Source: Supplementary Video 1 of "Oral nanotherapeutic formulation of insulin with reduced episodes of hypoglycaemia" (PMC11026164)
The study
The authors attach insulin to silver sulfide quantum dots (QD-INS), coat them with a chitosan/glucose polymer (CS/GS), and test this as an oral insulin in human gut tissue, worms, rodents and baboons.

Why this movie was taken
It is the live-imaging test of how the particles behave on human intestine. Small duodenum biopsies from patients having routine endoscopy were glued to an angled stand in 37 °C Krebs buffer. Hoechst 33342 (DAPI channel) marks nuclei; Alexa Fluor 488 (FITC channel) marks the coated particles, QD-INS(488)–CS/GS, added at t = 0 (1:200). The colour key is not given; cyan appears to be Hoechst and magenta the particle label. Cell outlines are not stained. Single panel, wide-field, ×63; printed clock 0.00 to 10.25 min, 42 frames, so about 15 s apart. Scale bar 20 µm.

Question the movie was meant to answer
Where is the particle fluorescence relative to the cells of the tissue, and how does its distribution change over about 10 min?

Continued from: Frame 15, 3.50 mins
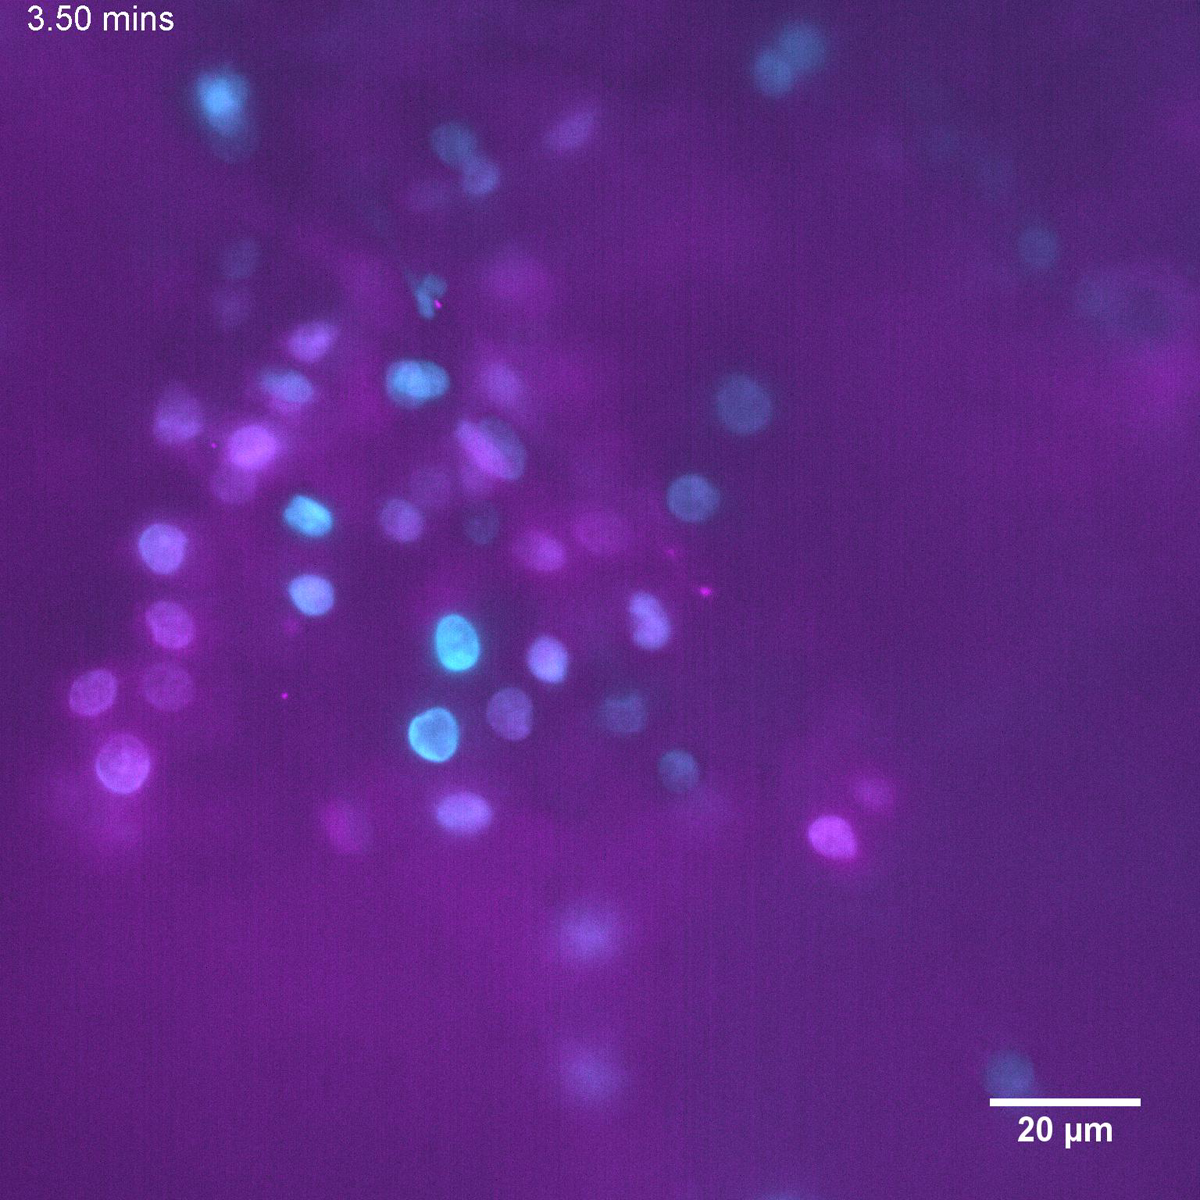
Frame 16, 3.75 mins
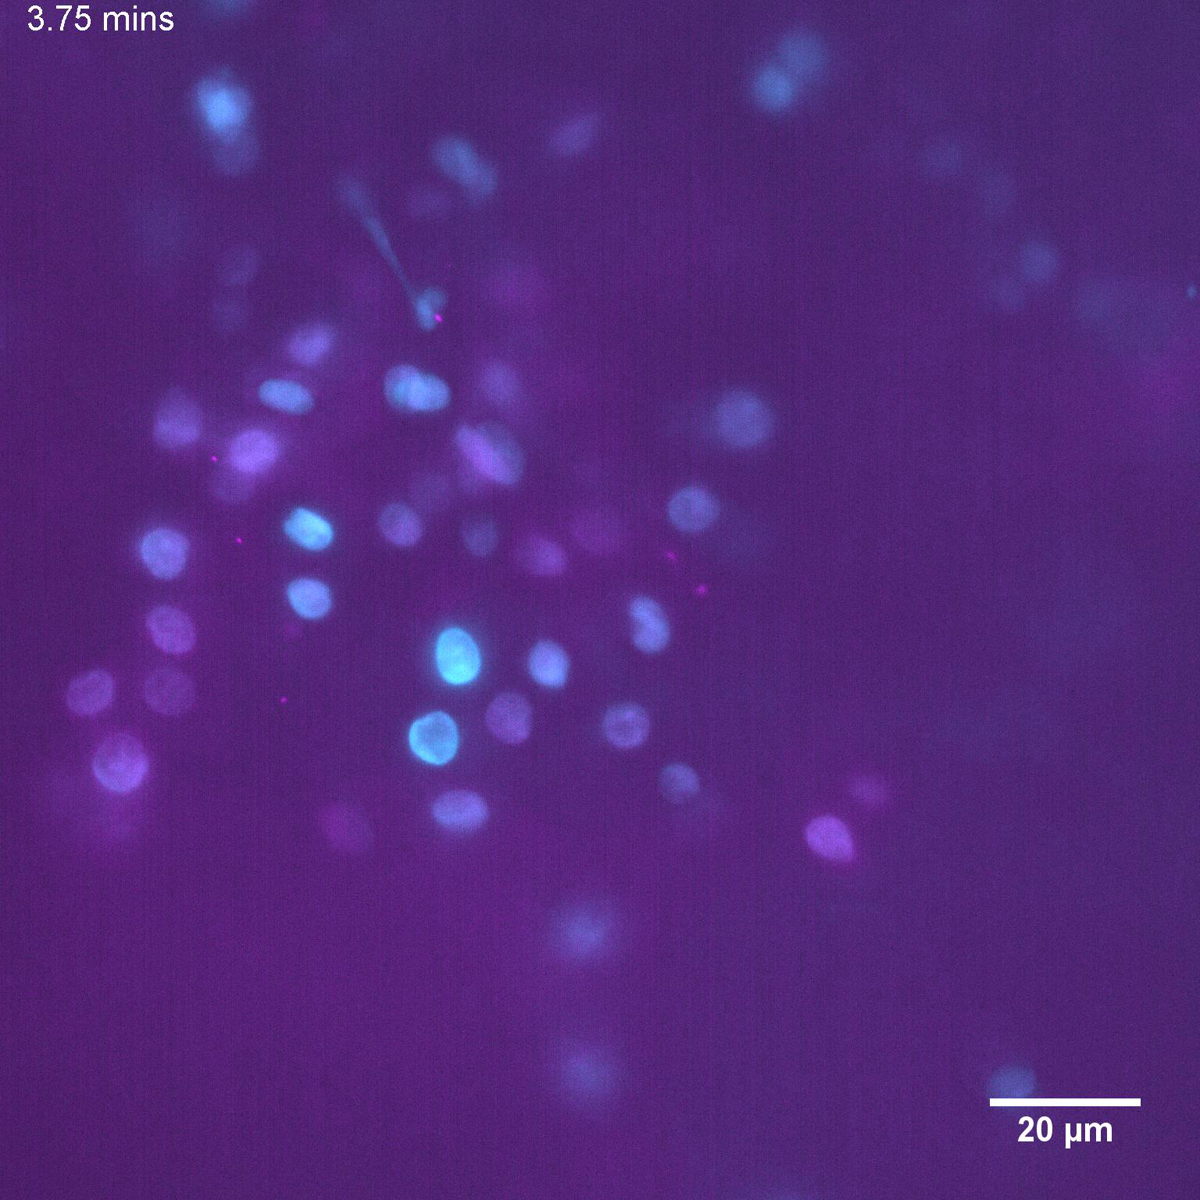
The cells' label contrast starts to swap between layers. Alexa 488 falls in the fluid and over the flank pair, cluster and lower cells, although one flank cell and the cluster's largest nucleus stay well above background. Within the same 15 s most central nuclei, dark or neutral at 3.25, rise above their surroundings again, including the upper of the two brightest. Because Hoechst in most of them changes little and many recover together, this suits restored visibility of label already there better than sudden uptake. One lower central nucleus gains label as its Hoechst outline sharpens, so "label-poor" can partly mean out of focus.

The layer division in motion holds: many central nuclei move 1–2 µm toward the lower cells, the outer ones about 0.5 µm, with a few central cells in between. A new speck appears beside a central nucleus near the flank.

The lobed cell's Hoechst-positive strand, faint at 3.50, is now bright and nearly 20 µm long, probably swinging through focus. It could be DNA pulled from a damaged cell. It carries no particle label above its surroundings, while the adjacent speck stays with the nucleus.

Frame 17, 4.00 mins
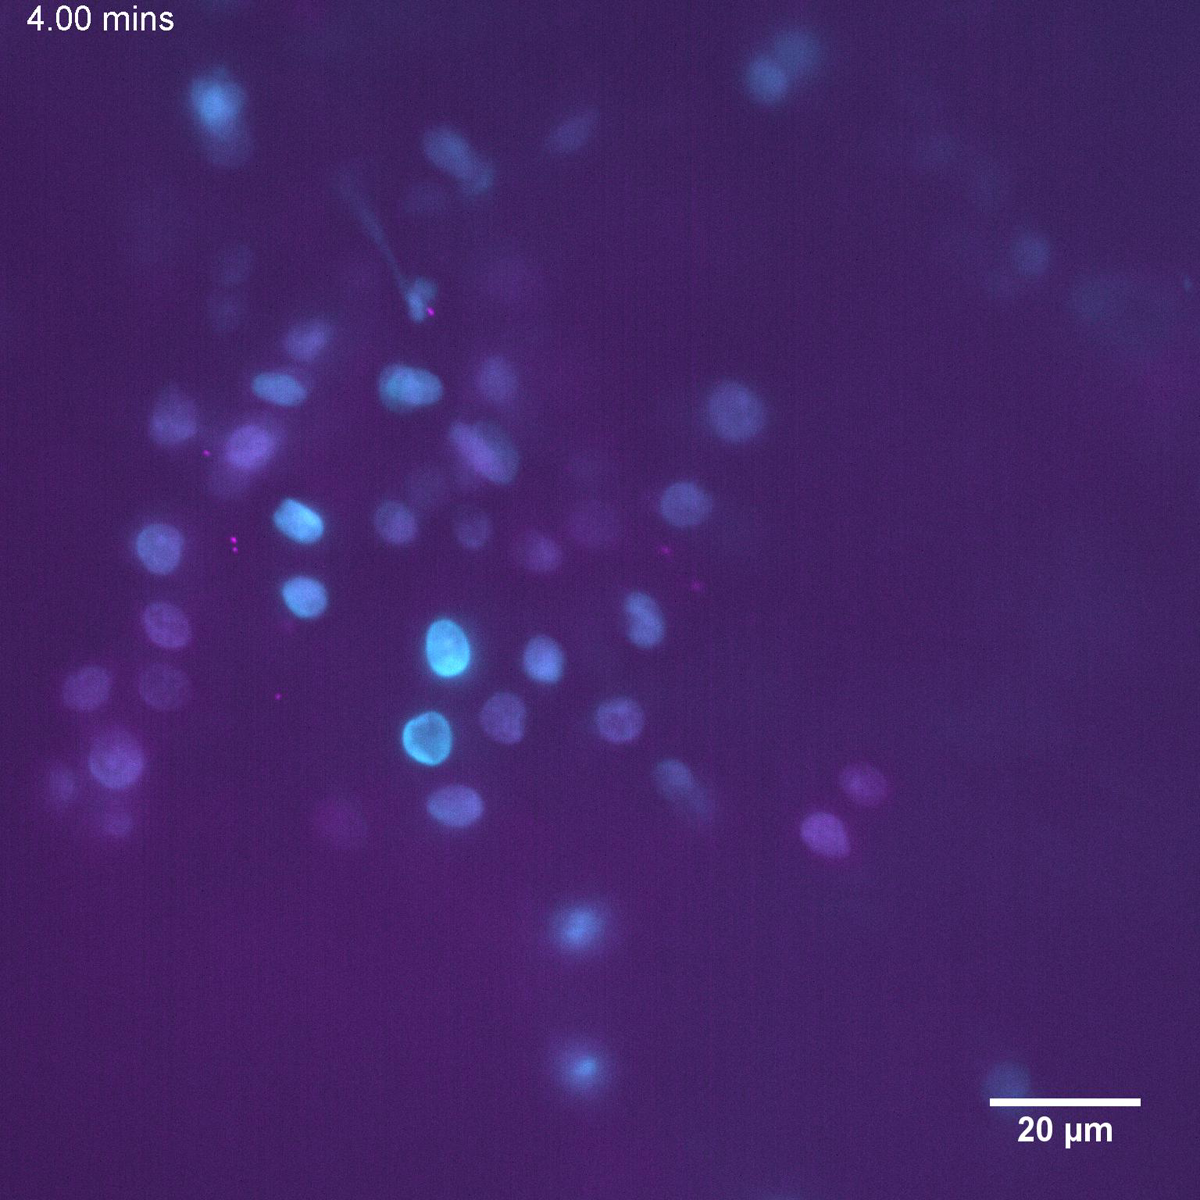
The cells that seemed to lose particle label at 3.50 had not released all of it. As the lower part of the biopsy comes back toward focus, the second flank cell regains a distinct, tinted nucleus and two small cluster nuclei reappear, although Alexa 488 in the fluid is falling. This supports the focus explanation and label retained in or over these cells, but not new uptake. The isolated lower nuclei, still soft, also remain somewhat brighter than their surroundings.

Both layers are now label-positive together for the first time since 2.75. The upper of the two brightest central nuclei stands about 30% above its surroundings, while the lower shows little beyond a rim. No cytoplasm fills with puncta. Between a central nucleus and the label-rich nuclei near the flank, a single speck is now a pair about 1.4 µm apart, outside any nucleus. A second aggregate may have stuck there, the first may have split, or focus may have separated two; one frame cannot decide.

The strand fades but stays attached to the lobed nucleus, which moves about 1.5 µm with its tethered speck.

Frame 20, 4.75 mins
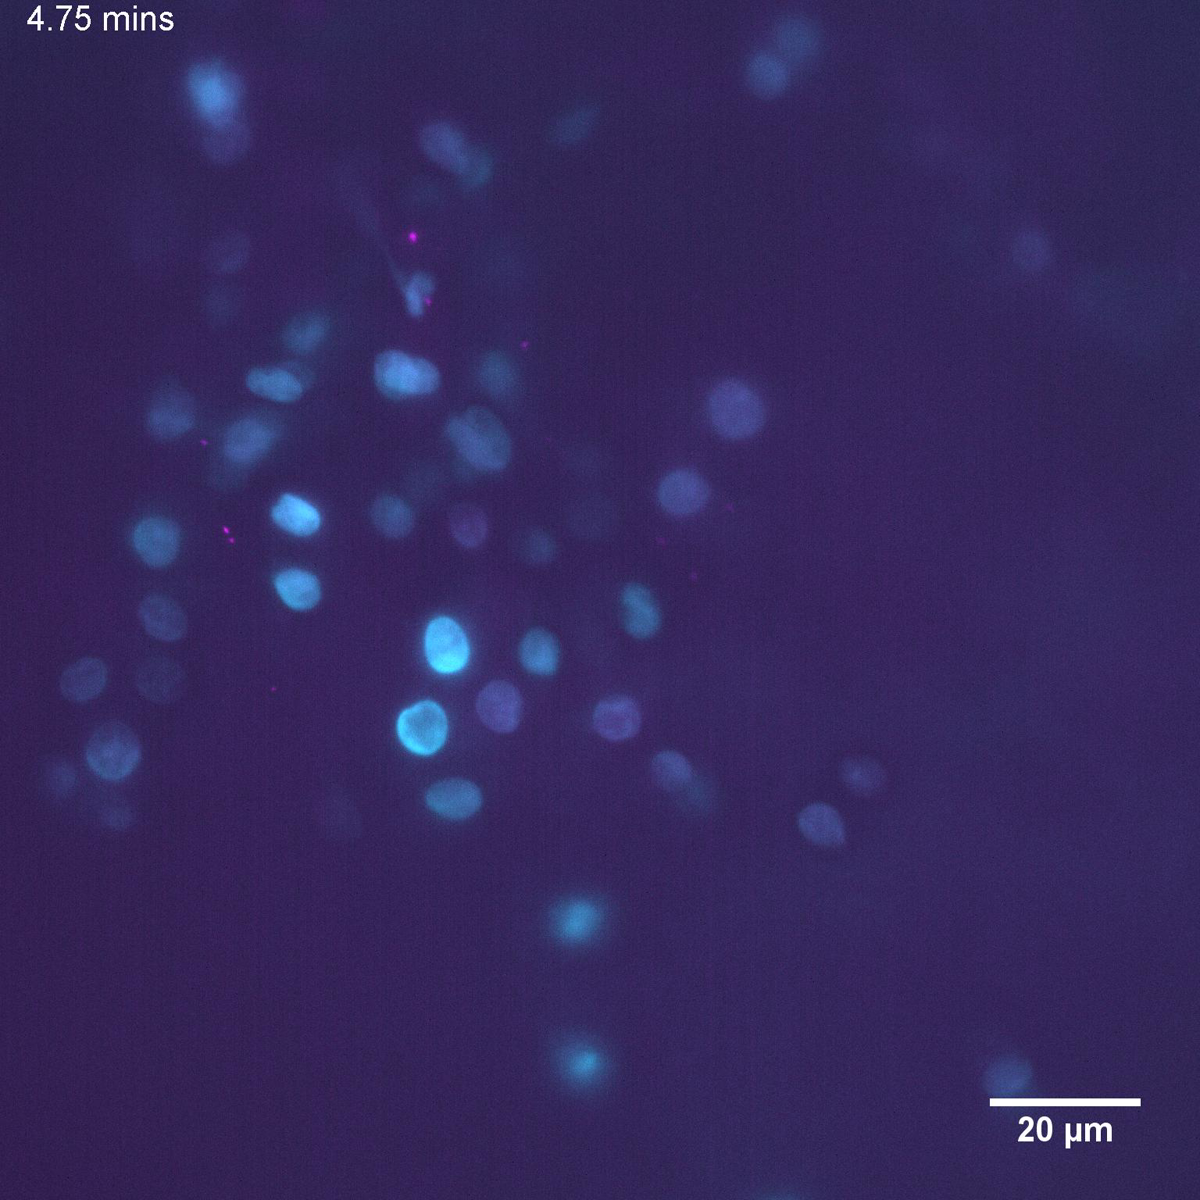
The two cell layers exchange label contrast within 15 s. Between 4.25 and 4.50 the flank pair, cluster and lower cells lose about half of their excess, while the lobed cell, the large nucleus beneath it, the two round nuclei, two lower central ones and the upper of the two brightest central nuclei all gain. This holds at 4.75 as the haze falls. Their Hoechst images barely change, so uptake and release by dozens of cells at once is implausible. The particle image probably shifted its focal depth, or bright fluid moved relative to the layers.

The aggregates need the same caution. A speck appears about 8 µm from the lobed nucleus at 4.50, exactly when its layer brightens, and two older specks beyond the central cells dim, as expected for refocusing. Another, beside a central nucleus by 4.25, also persists to 4.75. Both stay attached, as aggregates stuck to mucus or cell surfaces would. The flank specks remain two, their spacing varying by under 1 µm, which suggests separate aggregates on a flexible tether.

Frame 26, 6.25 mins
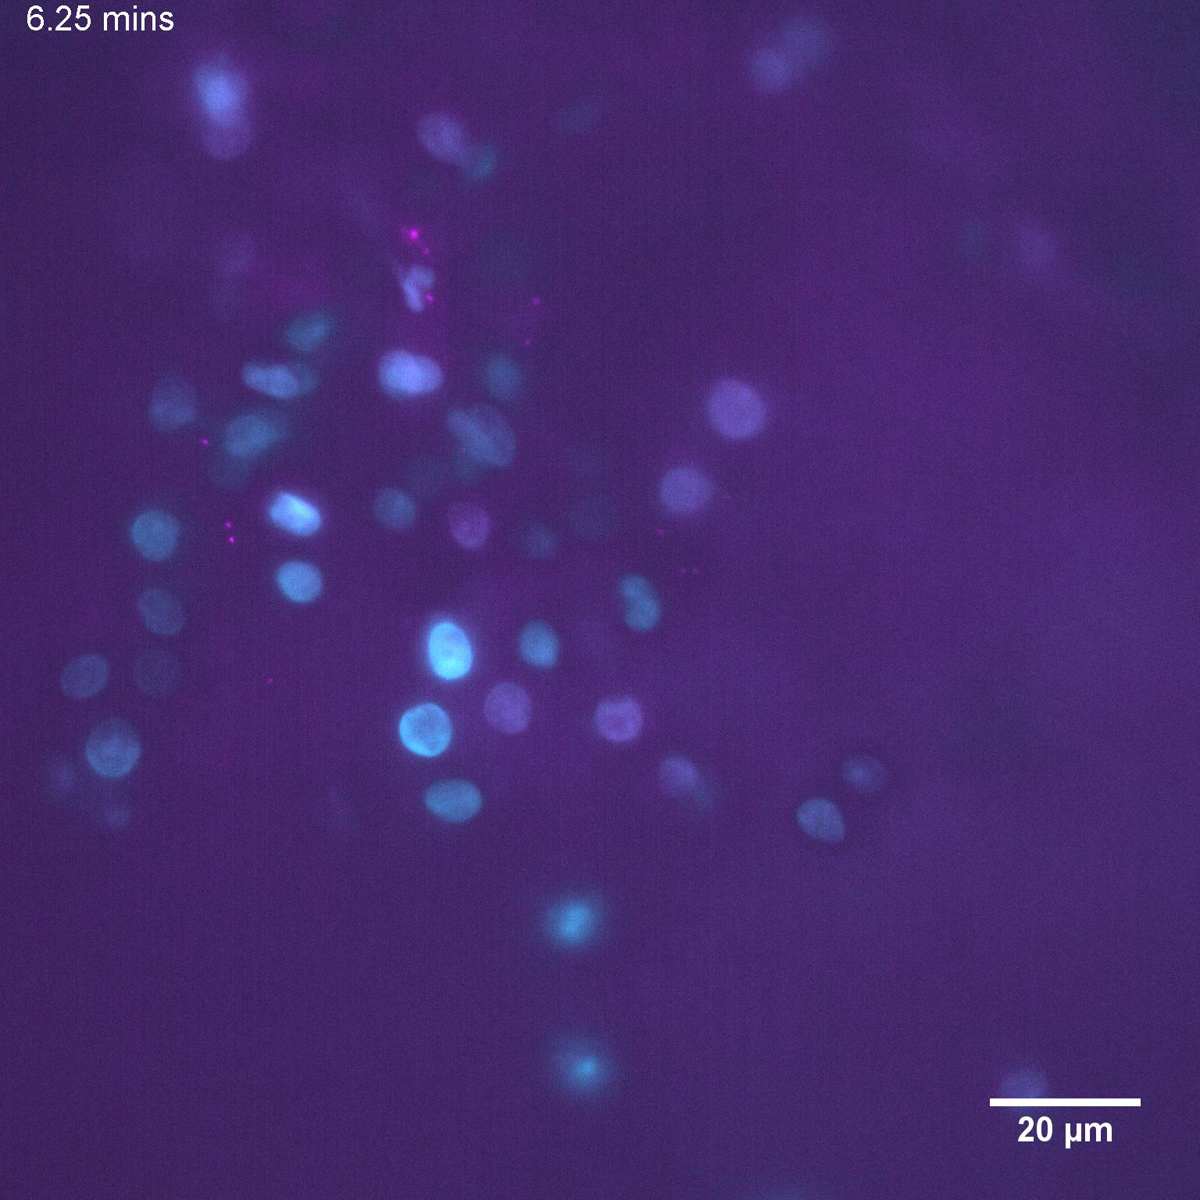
The tissue catches more particle label as attached aggregates, mainly around the lobed cell. Small specks join the established one about 8 µm away from 5.50 and others appear nearby by 6.00–6.25, with diffuse label close to them, as if particles were sticking to mucus or debris. Central nuclei keep a steady label contrast meanwhile, so refocusing explains this less easily than the 4.50 arrivals. Another speck, nearer the central cells, appears only at 6.25, so it could be focus. The flank specks change spacing but remain beside the same cells, again suggesting a flexible tether.

Central cells hold their tint. The large nucleus beneath the lobed cell, the two round nuclei, two lower central ones and the upper of the two brightest stay about 25–60% above their surroundings through the haze dips at 5.50 and 6.00. Label bound in leaky cells, or fixed overlying label, is likelier than endocytosis.

The outer cells lose their excess. The flank pair and cluster fade to background by 5.50, and dark margins return around the pair, suggesting exclusion. Bleaching, dye loss or depth could explain the fading. No cytoplasm fills with puncta, and no junction-like lines appear.

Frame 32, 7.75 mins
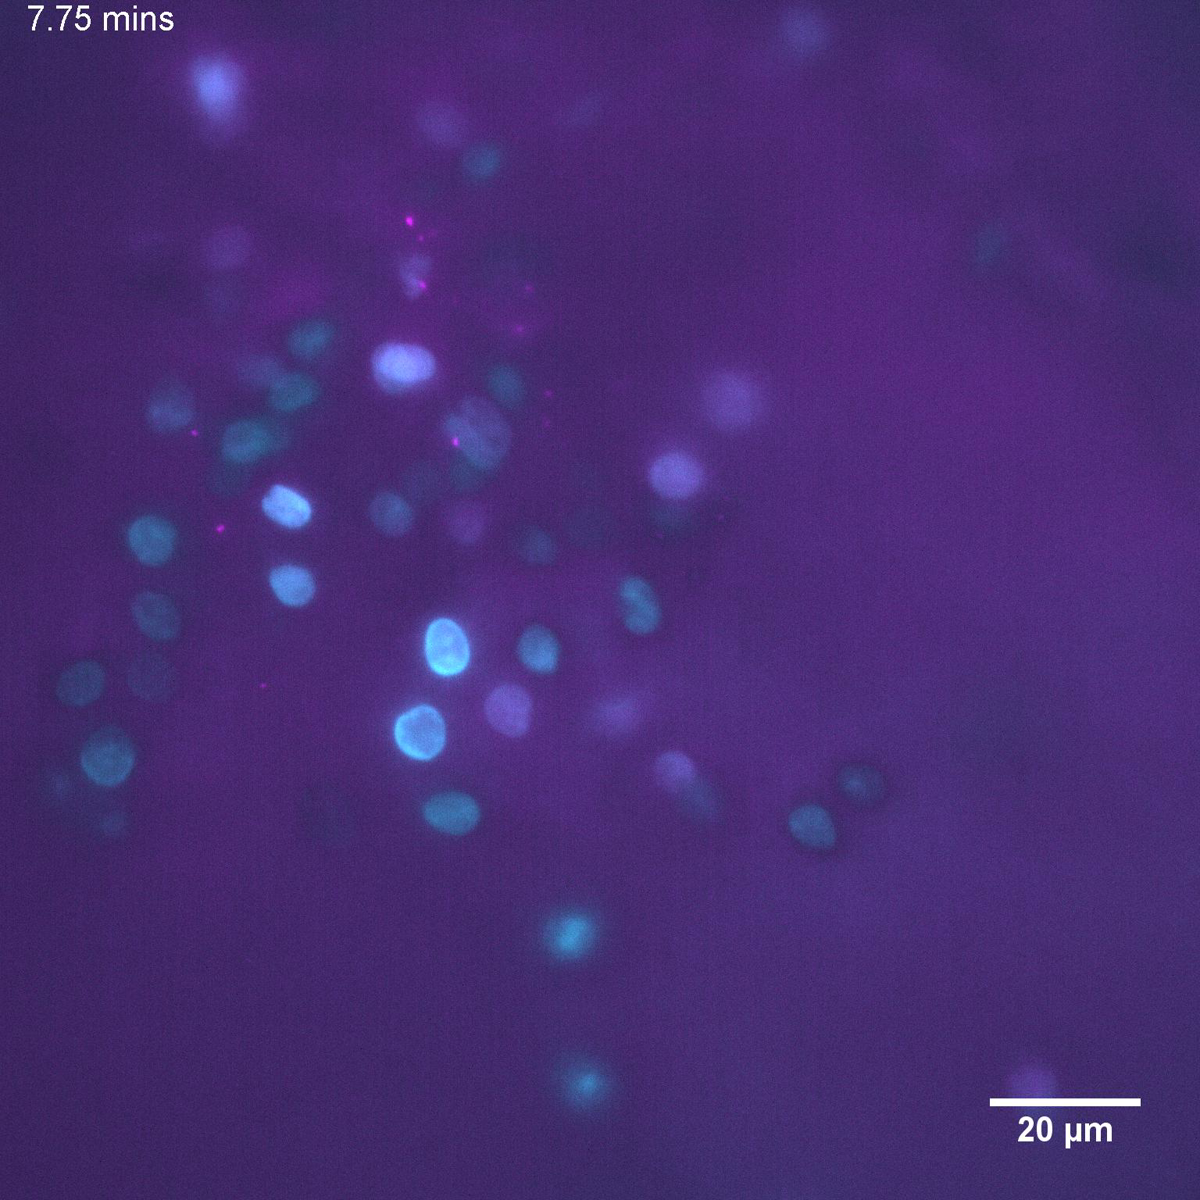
The tissue gains another attached aggregate, now directly beside a central cell: a speck, faint at 6.25, is bright by 6.50 at the rim of its large, pale nucleus and stays with it through 7.75. Its abrupt arrival suits capture at the cell surface or a focus change. A perinuclear vesicle remains possible, but no filling cytoplasm supports it. More faint specks gather between this cell and the lobed one, probably in the same mucus or debris.

The cells' layers slide apart. Between 7.50 and 7.75 many label-bearing central nuclei and specks move 1–2 µm toward the upper tissue edge, while the flank pair, cluster and lower cells move up to about 2 µm the other way. The layer division therefore persists after nearly eight minutes.

Label contrast follows it. The large nucleus beneath the lobed cell and the upper of the two brightest central nuclei stay clearly tinted, and the lower bright one keeps a weaker, rim-like signal. The flank pair alternates between faint nuclei and whole-cell shadows and is dark at 7.75. One lower tinted nucleus blurs, so its weaker signal is not evidence of release.

